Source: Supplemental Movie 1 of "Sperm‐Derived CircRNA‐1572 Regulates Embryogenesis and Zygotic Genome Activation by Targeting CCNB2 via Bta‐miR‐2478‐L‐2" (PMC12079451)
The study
The authors sequence RNA from pig oocytes, sperm and in vitro fertilised one-cell embryos, pick out circular RNAs that sperm may carry, and test what they do in early development by injecting siRNAs, microRNA mimics or inhibitors, or mRNA into fertilised eggs.

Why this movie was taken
The file is captioned only "Supplemental Movie 1" and the text available does not mention it, so its purpose is inferred. It appears to be a plain transmitted-light view, without fluorescence, of pig cumulus-oocyte complexes (an oocyte with surrounding cumulus cells) in a dish. It may belong to the in vitro fertilisation step, in which groups of 30 complexes are placed in 90 µl droplets and purified boar sperm are added for 6 h; whether sperm are present here is not stated. Single panel, no labels, no known injection or treatment. 441 frames; frame interval, scale and any speed-up are not given.

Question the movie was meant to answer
Not stated; probably, how do the complexes look and behave in the dish, and does anything move or change position over time?

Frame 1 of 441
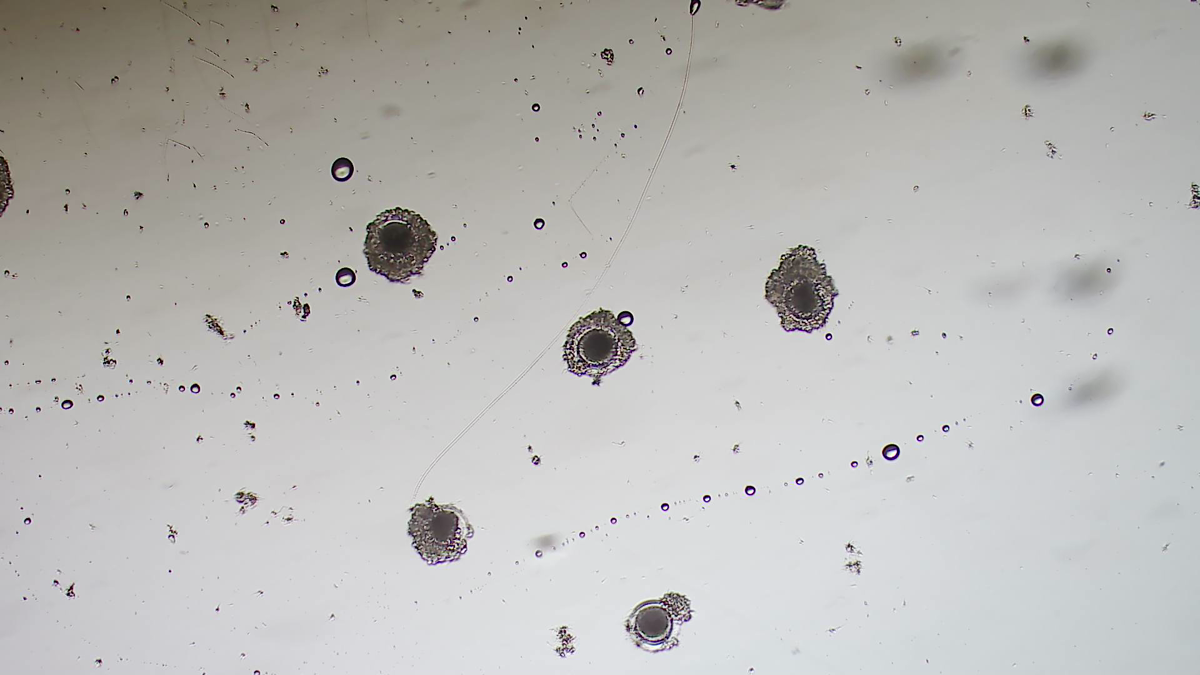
Each pig cumulus-oocyte complex is one oocyte inside a glycoprotein coat, the zona pellucida, surrounded by somatic cumulus cells. Pig ooplasm is packed with lipid droplets, which probably explains why each oocyte looks like a dense, dark sphere. In immature complexes, cumulus cells reach through the zona with fine projections and feed the oocyte through gap junctions, and they help hold it in meiotic arrest. Gonadotropin and EGF-like signals normally make them secrete hyaluronan, so the cumulus loosens into a wide, sticky cloud as meiosis resumes. Sperm must then cross any remaining cumulus and bind the zona before fusing with the egg, the step at which sperm RNA could enter.

Here, most of the complexes in focus keep a tight, granular cumulus shell a few cells thick, with no broad expanded halo, although the lower-left one is nearly bare along one side. That fits complexes that have not expanded, although partial stripping after maturation could look similar. The lowest complex has lost most of its cumulus, leaving a clump on one side and exposing the zona as a clear ring.

Sperm are very probably present. Fine hairs bristle from the loose clumps and from the exposed zona, and small bodies with a thin tail lie free in the medium. The clearest of these is at least half an oocyte's width long, about right for a sperm or two joined together. Heads are not cleanly resolved, and neither nuclear stage nor any cleavage is visible, so maturity and fertilisation remain open.

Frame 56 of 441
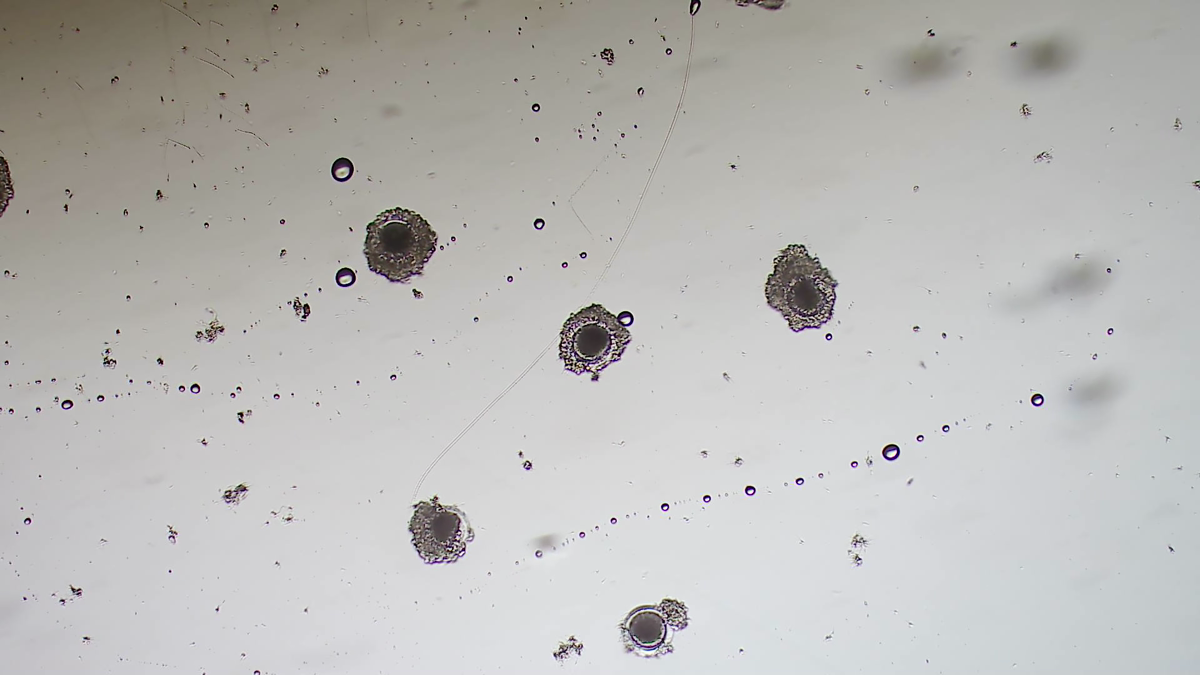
Sperm, or small clusters of them, are swimming throughout the dish, and cell clumps bristling with fine tails are being turned on the spot. Dozens of small tailed bodies travel along separate paths while the droplets and the long strand stay fixed, so the stage is not moving. About three quarters of the paths curve counterclockwise in this view, and their net headings point in all directions. That is what self-propelled cells do, and not what one current would do.

A detached pair of clumps to the right of the nearly denuded complex turns counterclockwise through nearly half a turn, about 3 degrees per frame. Hairs stick out all round both members, so they may be sperm stuck together by their heads, or shed cumulus cells coated with sperm. In other work, capacitating boar sperm form rosette-shaped agglutinates (PMC11911929), and sperm bound to mouse eggs spin them (PMC5335560). Beating tails are therefore the likely motor here, although single beats cannot be followed.

The upper-right complex also rotates counterclockwise, by roughly 13 degrees. The central and nearly denuded complexes each shift by a fraction of an oocyte's width, while the upper-left one is fixed. No cleavage or cumulus expansion is visible, so fertilisation remains open.

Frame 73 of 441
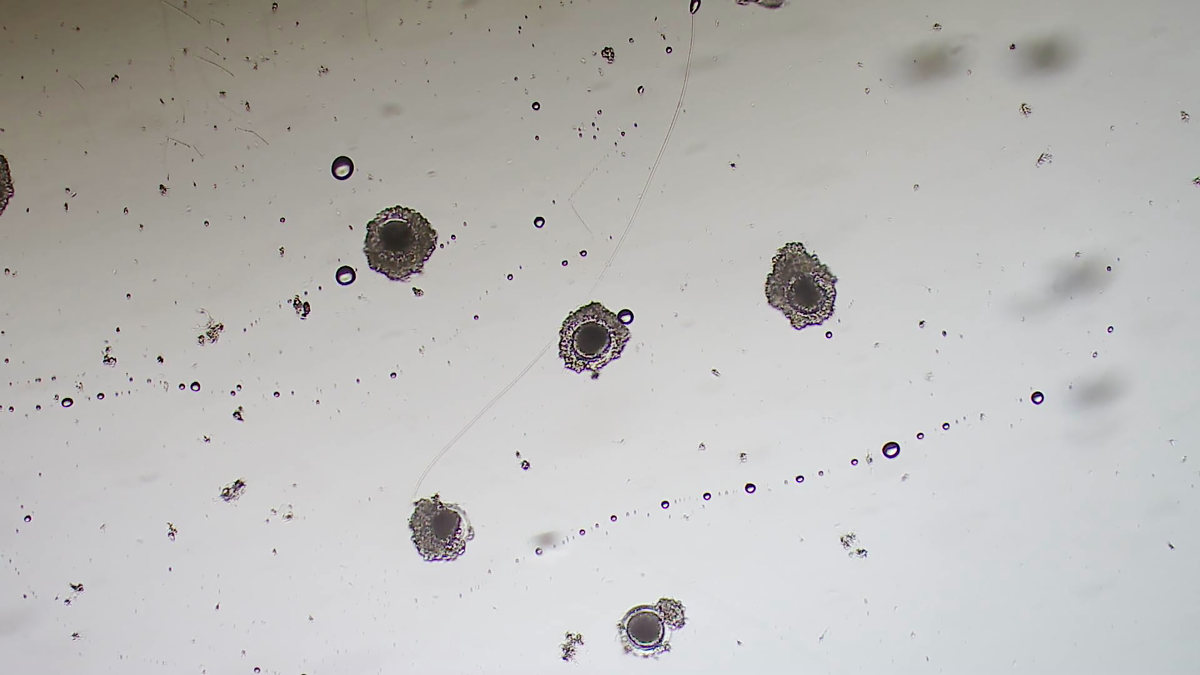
The tail-fringed clumps keep turning and drifting on their own, while the larger complexes stay nearly in place. The pair beside the nearly denuded oocyte turns further, by roughly 50 degrees, and shifts toward that oocyte. The clump on the oocyte's other side swings by about 35 degrees from oblique to nearly upright. Late in the interval the whole field jumps slightly, droplets and complexes together, so only movement relative to the droplets counts as biological.

Both clumps turn counterclockwise but at different rates, and both carry fine hairs like those of the free swimmers around them. Sperm attached by their heads and still beating would explain this, and they suit it better than a shared current, because neighbouring bodies head in unrelated directions. Small clumps should respond most because they have little drag, while the intact complexes probably sit on the dish. The denuded oocyte moves only marginally although hairs fringe its zona too, perhaps because pushes from different sides cancel.

Neither the oocytes nor the cumulus visibly change.

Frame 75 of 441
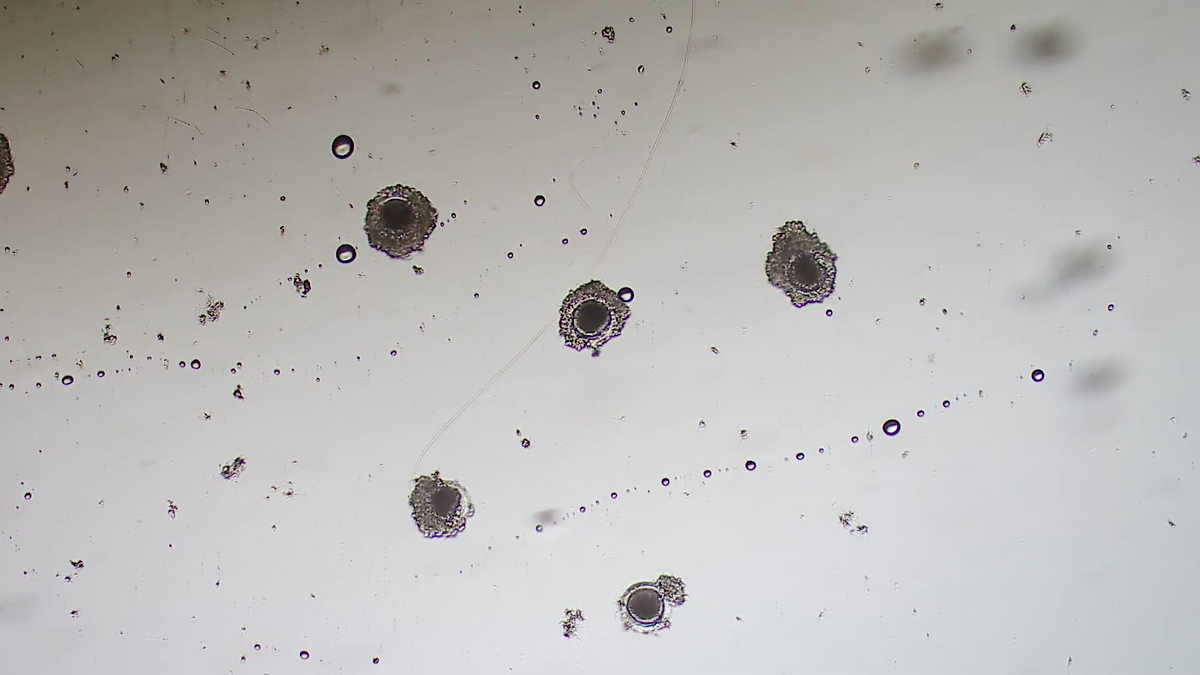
The focused complexes and most loose clumps keep their places relative to the droplets. The whole field slides by roughly a third of a complex's width over two frames, continuing the earlier jump, so the dish or camera moved rather than the cells. The clumps beside the nearly denuded oocyte show no further turn or drift beyond measurement error, as expected if their earlier motion was slow. This neither supports nor weakens attached sperm as the motor.

The blurred bodies on the far right, perhaps complexes or clumps at another depth, appear to shift only about half as far. If the dish moved, they may be floating in medium that lags behind the dish floor, whereas the focused complexes probably rest on it. Parallax from a moving camera could give the same difference, so this is not evidence of self-driven motion.

The zona, cumulus shells and uncleaved oocytes stay intact through the jolt, with no cells visibly shed.

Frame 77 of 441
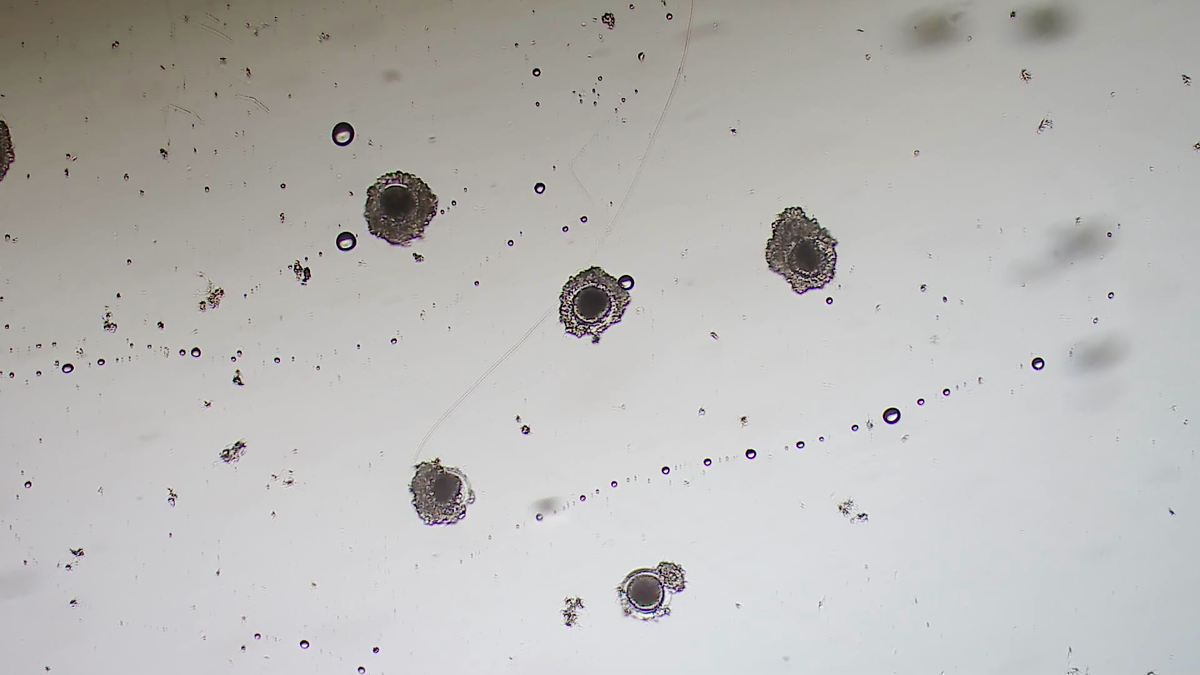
The blurred bodies on the far right, probably complexes or clumps above the plane of focus, are most likely carried by medium still moving after the dish was disturbed. While the droplets and focused complexes slide together by about a sixth of a complex's width, these bodies travel nearly twice as far in the same direction, mostly in the last frame. Having moved only half as far before, they now seem to catch up. Simple parallax should keep a fixed ratio, so this weakens the camera explanation in the last note and favours floating bodies that lag and then surge. This looks passive, with no sign of swimming.

The focused complexes keep their places relative to the droplets, consistent with resting on the dish floor. The clumps flanking the nearly denuded oocyte show no clear turn, so the surge says little about what rotated them earlier. Cumulus, zonae and rounded, uncleaved oocytes show no visible change.

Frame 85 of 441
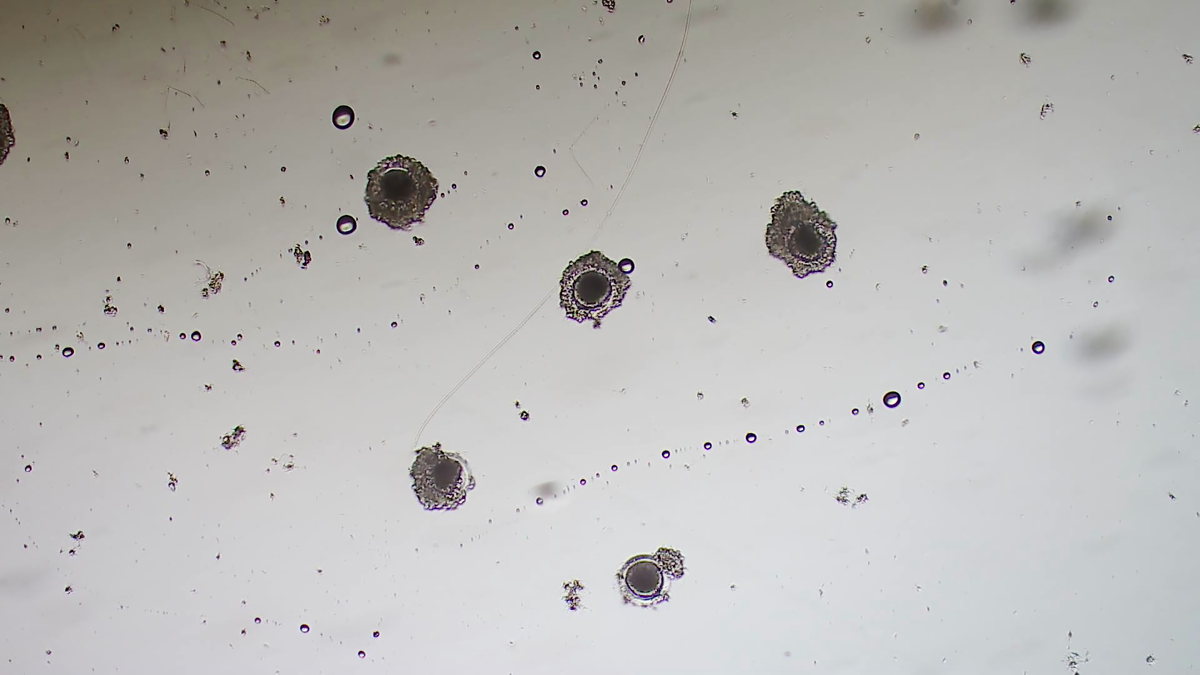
The tail-fringed clumps beside the nearly denuded oocyte go on turning through the dish disturbance. The pair on the right swings counterclockwise by about 25 degrees, from a clear slant to nearly level, and the clump on the left turns the same way by roughly 15 degrees, both close to their earlier rates. Rotation that keeps its pace while the medium is being shaken needs a driver carried by the clump itself, which favours attached, beating sperm over a passing surge or a steady eddy.

The medium meanwhile behaves quite differently. The blurred bodies on the far right, probably above the plane of focus, surge well past the dish in the first two frames and then swing part of the way back, as floating bodies would in sloshing fluid. The focused complexes and droplets still slide together, by about a fifth of a complex's width in all. The blurred body beside the lower droplet row keeps pace with the dish, so it may be settled or near the floor.

Cumulus, zonae and uncleaved oocytes show no visible change.

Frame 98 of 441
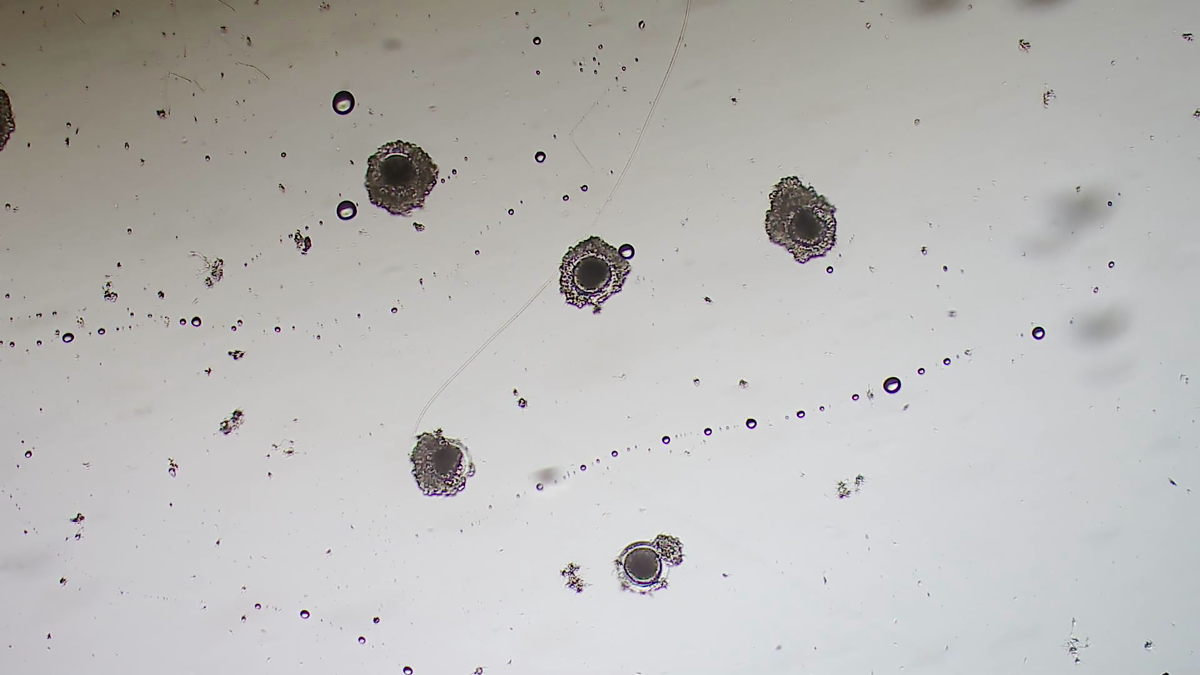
The tail-fringed pair to the right of the nearly denuded oocyte keeps turning. It passes through level so that its far end now points upward, nearly 40 degrees on, in the same counterclockwise sense and at about the same rate per frame as before. The rotation has thus outlasted the dish disturbance, and the driver is a sustained one, most simply the beating of the sperm whose tails fringe the clump. The clump on the oocyte's other side also tilts away from upright by about 25 degrees in the same sense. Several small bodies near the centre drift slightly, as weakly held or swimming bodies should.

The focused complexes stay in register with the droplets as the whole field slides slowly and steadily, consistent with resting on the dish floor. The blurred bodies on the far right now slightly outrun the slide, as floating bodies might. Oocytes remain uncleaved and the cumulus shells show no expansion.

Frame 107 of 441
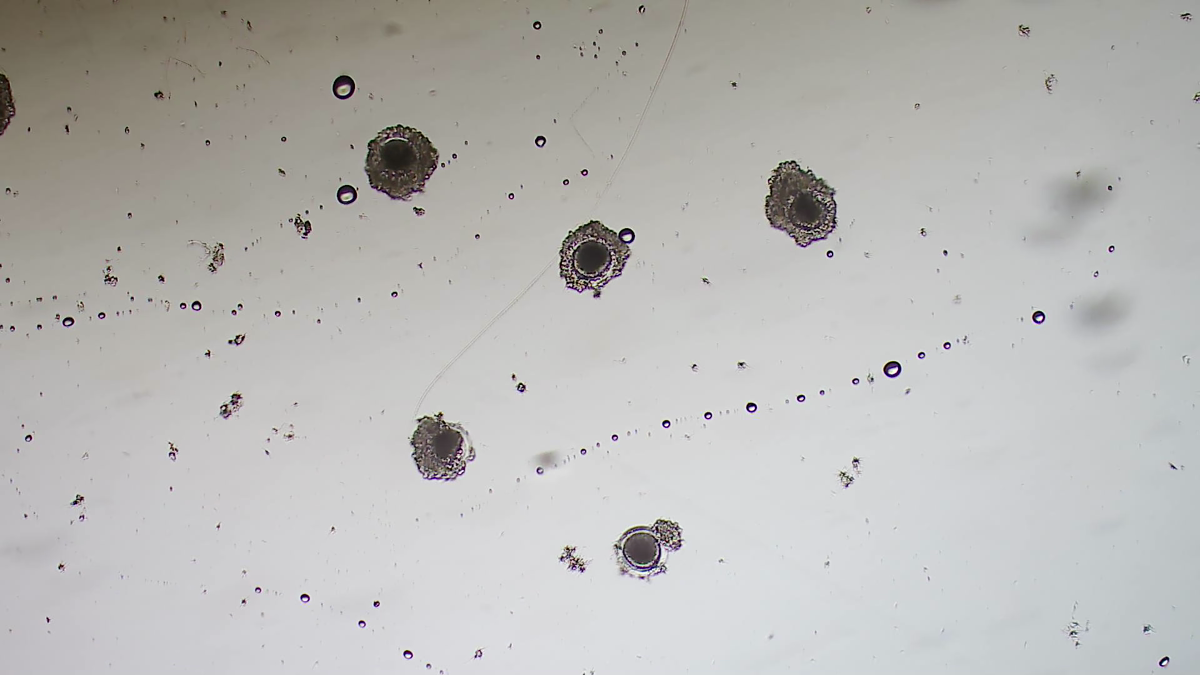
The two tail-fringed clumps flanking the nearly denuded oocyte are both still being turned, so whatever drives them is lasting and local. The pair on the right steepens by roughly 25 degrees, near its earlier rate. The clump on the left tilts further from upright by perhaps 15 to 20 degrees in the same sense.

Their agreement does not require a shared shear. In mouse IVF, sperm-driven eggs mostly spin counterclockwise, which has been explained by the shared handedness of the tail beat together with the nearby dish floor (PMC5335560), and sperm attached to these clumps could act the same way. The oocyte between them does not turn: its attached cumulus clump keeps its bearing, probably because the heavier complex rests on the dish floor.

The other focused complexes move with the droplets as the whole field slides. The upper blurred body at the far right changes outline slightly, as a loosely floating one might. Cumulus, zonae and uncleaved oocytes show no visible change.

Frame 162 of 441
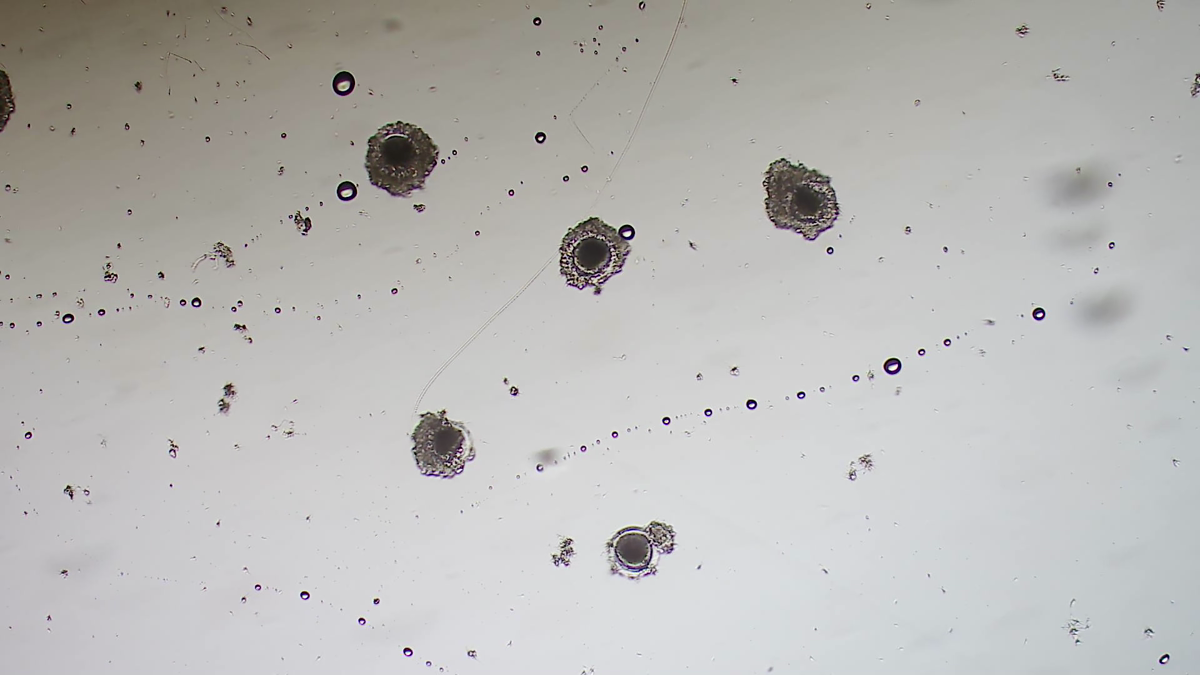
The loose clumps keep spinning, each driven by the sperm tails on its own surface, as far as can be judged. The pair to the right of the nearly denuded oocyte makes nearly another half turn at a steady pace, so its two members swap places. The clump to the left of that oocyte turns the same way, but only by roughly 110 degrees. The oocyte shifts toward this left clump by about a fifth of its width without clearly turning, while the right-hand pair moves away. The upper-right complex rotates counterclockwise by about 14 degrees, so it is not firmly stuck down.

Free swimmers continue around them, and most of their paths curve counterclockwise too, some closing into small rings. A few run nearly straight. Swimming sperm and sperm-laden clumps therefore share a handedness, as in mouse IVF, where the tail's helical beat next to the dish floor is the proposed reason (PMC5335560). Small eddies could add to the motion but would not make neighbouring bodies circle separately.

The oocytes stay uncleaved and the cumulus unexpanded.

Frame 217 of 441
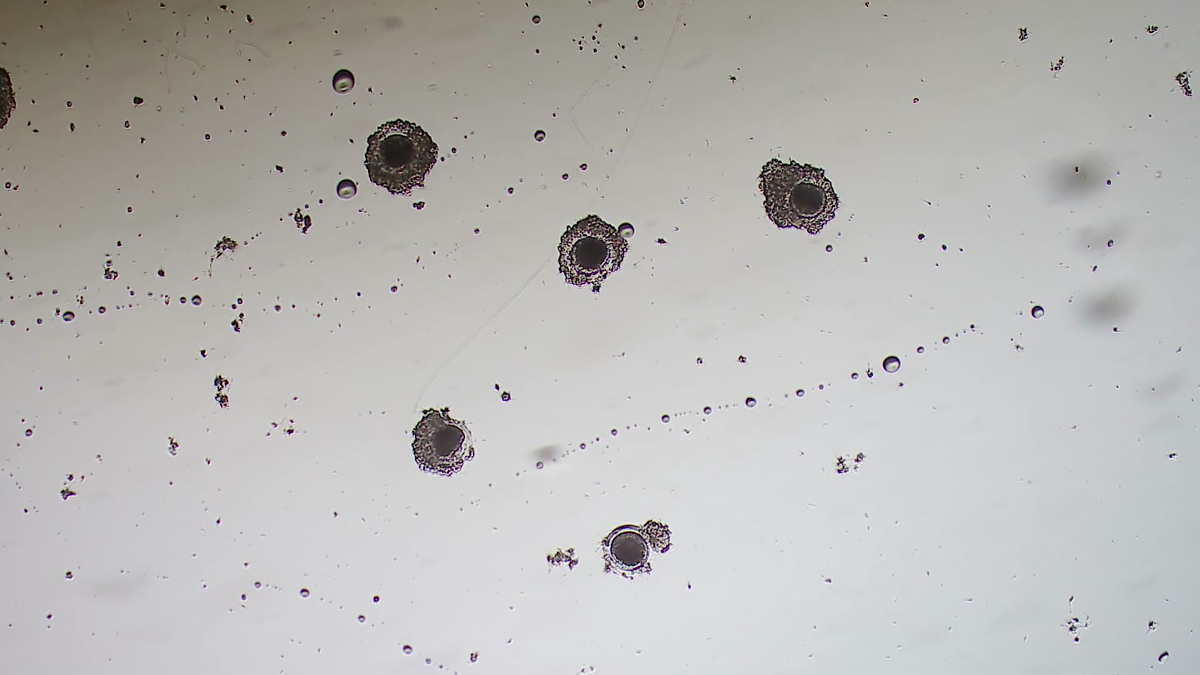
Sperm clusters swim and spin clumps from close by, while the fluid around the floating bodies is nearly still. The pair to the right of the nearly denuded oocyte rotates steadily through roughly 160 degrees in the same sense as before. The left clump turns about 115 degrees the same way, from near upright to nearly level. The blurred bodies at the far right move little, which weakens a broad current as the motor.

The free bodies head in unrelated directions. One between the central and upper-right complexes travels toward the central one by nearly half a complex's width, with a dense end leading and fine hairs trailing behind. That posture is what a small bundle of sperm joined at the heads would show as it swims, and passive debris has no reason to adopt it.

The denuded oocyte shifts slightly toward its left clump and barely turns. The upper-right complex rotates by roughly another 10 degrees. Refocusing partway through makes the cumulus look darker and the tails on its edge clearer; no expansion or cleavage is visible.

